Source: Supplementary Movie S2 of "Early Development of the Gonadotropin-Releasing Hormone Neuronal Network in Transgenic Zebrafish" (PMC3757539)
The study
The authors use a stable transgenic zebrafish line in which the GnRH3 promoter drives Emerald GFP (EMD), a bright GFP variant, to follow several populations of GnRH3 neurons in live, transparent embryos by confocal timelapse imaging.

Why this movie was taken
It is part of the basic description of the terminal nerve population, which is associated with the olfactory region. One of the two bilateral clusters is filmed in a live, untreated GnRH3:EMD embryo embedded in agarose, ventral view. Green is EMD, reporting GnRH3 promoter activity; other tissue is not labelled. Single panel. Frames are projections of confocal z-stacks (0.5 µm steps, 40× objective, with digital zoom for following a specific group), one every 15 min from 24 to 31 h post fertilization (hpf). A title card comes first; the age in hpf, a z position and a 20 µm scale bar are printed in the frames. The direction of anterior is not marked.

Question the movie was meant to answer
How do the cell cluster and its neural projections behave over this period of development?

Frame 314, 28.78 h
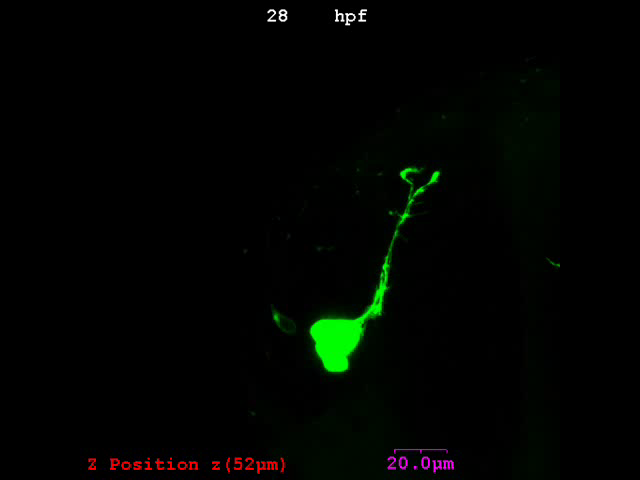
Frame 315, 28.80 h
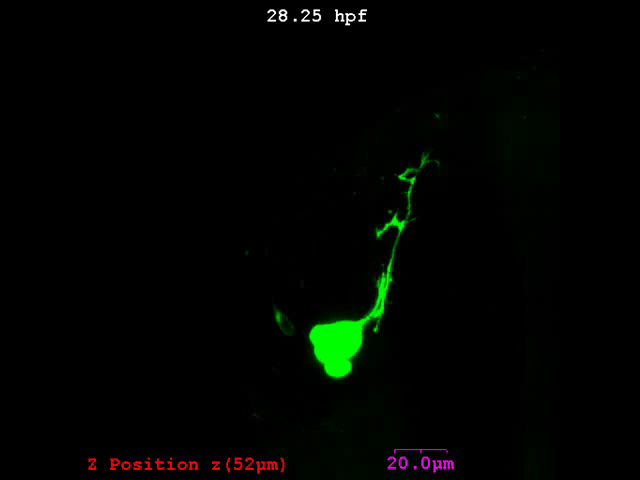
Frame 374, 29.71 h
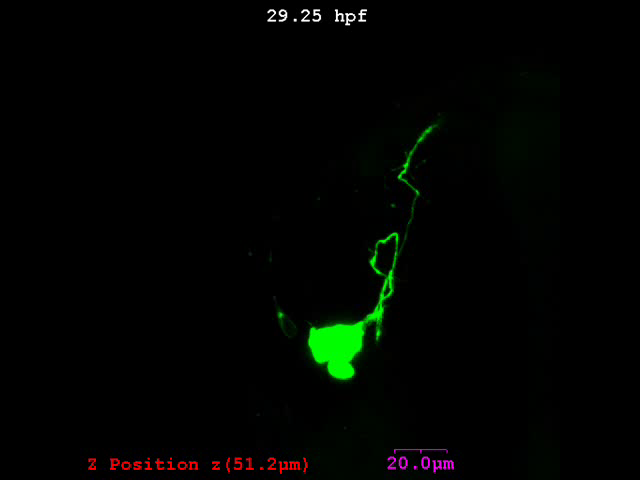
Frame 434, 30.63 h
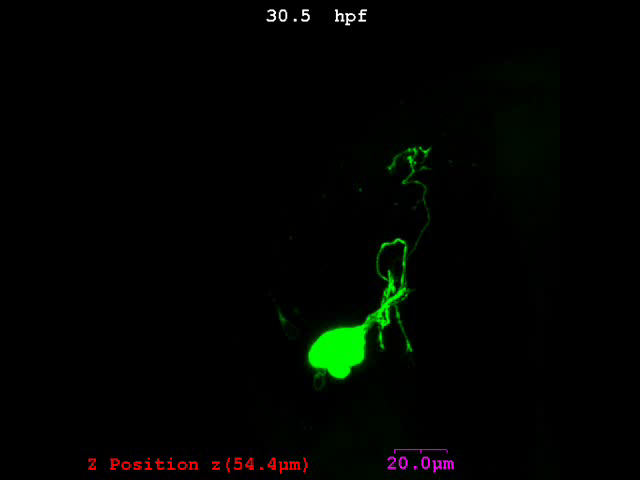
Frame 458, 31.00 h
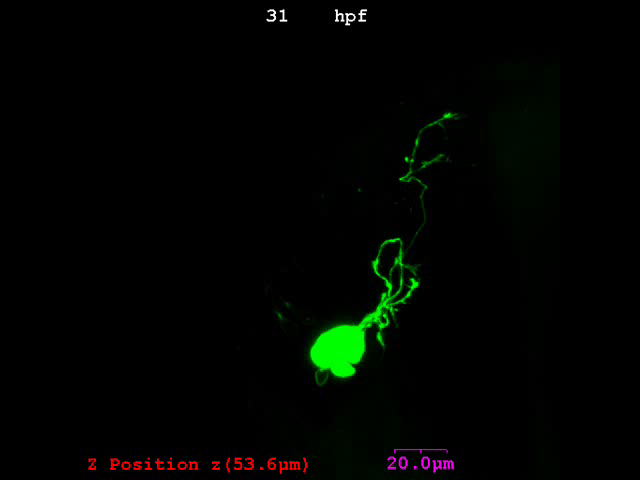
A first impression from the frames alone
The projection changes its leading tip by promoting a neighbouring hooked branch, and the hook's corner then stays put. Seen: at 28-28.5 hpf a thick hooked arm sits beside the leading tip. The old tip blunts and is gone by 29 hpf, and the path now runs through the hook. Its corner remains a sharp zigzag to 31 hpf while everything beyond it branches, retracts and regrows. Known: in other neurons, growth cones can turn by selecting one branch and losing others. Inference: the corner is a firm adhesion or guidepost contact, so this axon steers in anchored steps rather than by smooth turning. What is unusual is how long the kink lasts (about 2 h) without being pulled straight while the tip beyond it exerts and loses force.

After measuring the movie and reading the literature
Nerve fibre swaps tips, then keeps its kink
In one nerve fibre of one live zebrafish embryo, a straighter tip disappeared, the path continued through a hooked side arm, and the hook's sharp corner was still there, within about 2.6 µm of one place, in all nine images taken over the next two hours.

What the movie cannot test comes first. This is one switch and one corner in one fibre of one embryo. There is no depth, no tissue label, no tension measurement and no second embryo at sufficient detail. A nearby speck, the only local reference, did not confirm that the corner is fixed: relative to it the corner ranged 4.2 µm in y between 29 and 30.25 h, more than the elbow did, though the speck may itself have moved.

What is seen is this. At 28.5 and 28.75 h a straighter arm and a hooked arm coexist; by 29 h the straight one is gone and the path runs through the hook. Signal over the straight arm fell from 16543 to 259 while that over the hook doubled. One image per 15 min leaves the order of contact and withdrawal unseen. A second fibre seems to withdraw at 28 to 28.5 h, so the straight arms of 28.0 and 28.5 h may differ.

The corner then appears in 9 of 9 images to 31 h, within 1.9-2.3 µm in x and 2.3-2.6 µm in y. The elbow ranged about 4.2 µm in x, but only 2.5-3.0 µm in y, so the corner is clearly steadier sideways and not lengthwise. The tip wandered about 14 µm. The soma shifted about 1 µm, but it lies far away and local deformation remains possible. These positions rest on hand-read points; a wide automatic search failed at two times.

The kink also sharpened: elbow angle 126 to 105 degrees, path over chord 1.12 to 1.25. The shaft looks slack or pushed, which speaks against a pull being resisted. A second hairpin in the bundle persists too, and control retinal axons commonly undulate. Passive persistence is therefore a serious rival (35%) to a local hold or confinement (45%). Adhesion, a guidepost cell or a basement-membrane gap cannot be told apart.

The source text says the projections meander, and Fig. 3A prints the zigzag unmarked. Figs 1, 2 and 4 were not opened, and the text was read by passages. The nearest paper opened describes olfactory axon tips held at the brain wall while cell bodies move away. What is left as new is a mid-shaft corner that lasted two hours after a branch switch, counted once. Three-dimensional imaging of several embryos and a cut beyond the corner would decide.

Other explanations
1. Passive persistence (about 35%): a slack or pushed fibre simply keeps its bend. For: the bend sharpened, path/chord rose to 1.25, the corner is no steadier than the elbow in y, and a second hairpin in the same bundle also lasts from 28.25 to 31 h. Against: sideways, the corner moved less than the elbow.
2. Anatomical gate, such as a basement-membrane gap or brain entry point: a form of confinement inside the 45%, not separable from adhesion here. For: olfactory axons at this age use restricted exit and entry points, 10-20 µm apart in depth. Against: no label and no depth in the movie.
3. Projection of two fibres or of a step in depth (about 15%). For: two strands until 28 h. Against: one thin continuous line through elbow and corner in 9 of 9 later images; a depth step could still exaggerate the angle.
4. Drift, repeated frames or video artefact (about 5%). Repeats are display holds; soma shift about 1 µm. Local tissue deformation is not excluded.

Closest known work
Nearest opened: PMC5561127 (passages): zebrafish olfactory placode axons elongate while their tips stay attached to the brain wall. Same region and a fixed point on an axon; there the tip is fixed and the cell body moves, here a mid-shaft corner persists while the tip moves. What is left as new is only that one mid-shaft corner lasted 2 h after a branch switch.
PMC11666240 (passages): olfactory axons cross basement membranes at restricted exit and entry points and need laminin to navigate; no retained corner in passages read.
PMC2278142 (passages): zebrafish nucMLF growth cones retract and redirect; branches in laminin mutants; no lasting kink in passages read.
PMC8725463 (passages): olfactory sensory axons extend and retract repeatedly; no kink in passages read.
PMC5478281 (passages): olfactory axons in culture; entangled junctions can stay static and an obstacle prevents straightening. Similar mechanics, in vitro.
PMC12321894 (passages): most control Xenopus retinal axons in the optic tract have small undulations, increased by a beta-catenin mutant. Bent axons are therefore ordinary; still images.
PMC4122407 (passages): same line; bouton counts, no growth dynamics in passages read.
Abstract only: PMC8714070 (branches from filopodia outlast those from split growth cones).

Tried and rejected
The speck near (392,207) as local reference: it gave corner movement of 4.2 µm in y over 29-30.25 h, against the reading; it moved about 3-4 µm relative to the soma over 27.5-30.25 h and then became too dim, so neither it nor the corner can be called the fixed one. A second speck near (449,163) was usable only at 29.75-30 h before fading. The wide-window corner finder jumped to neighbouring branches and then failed at a higher threshold; small windows round hand-read points replaced it. A beaded filament approaching from the left at 26-27.25 h was considered as the contact at the corner, but met the shaft about 10 µm lower.

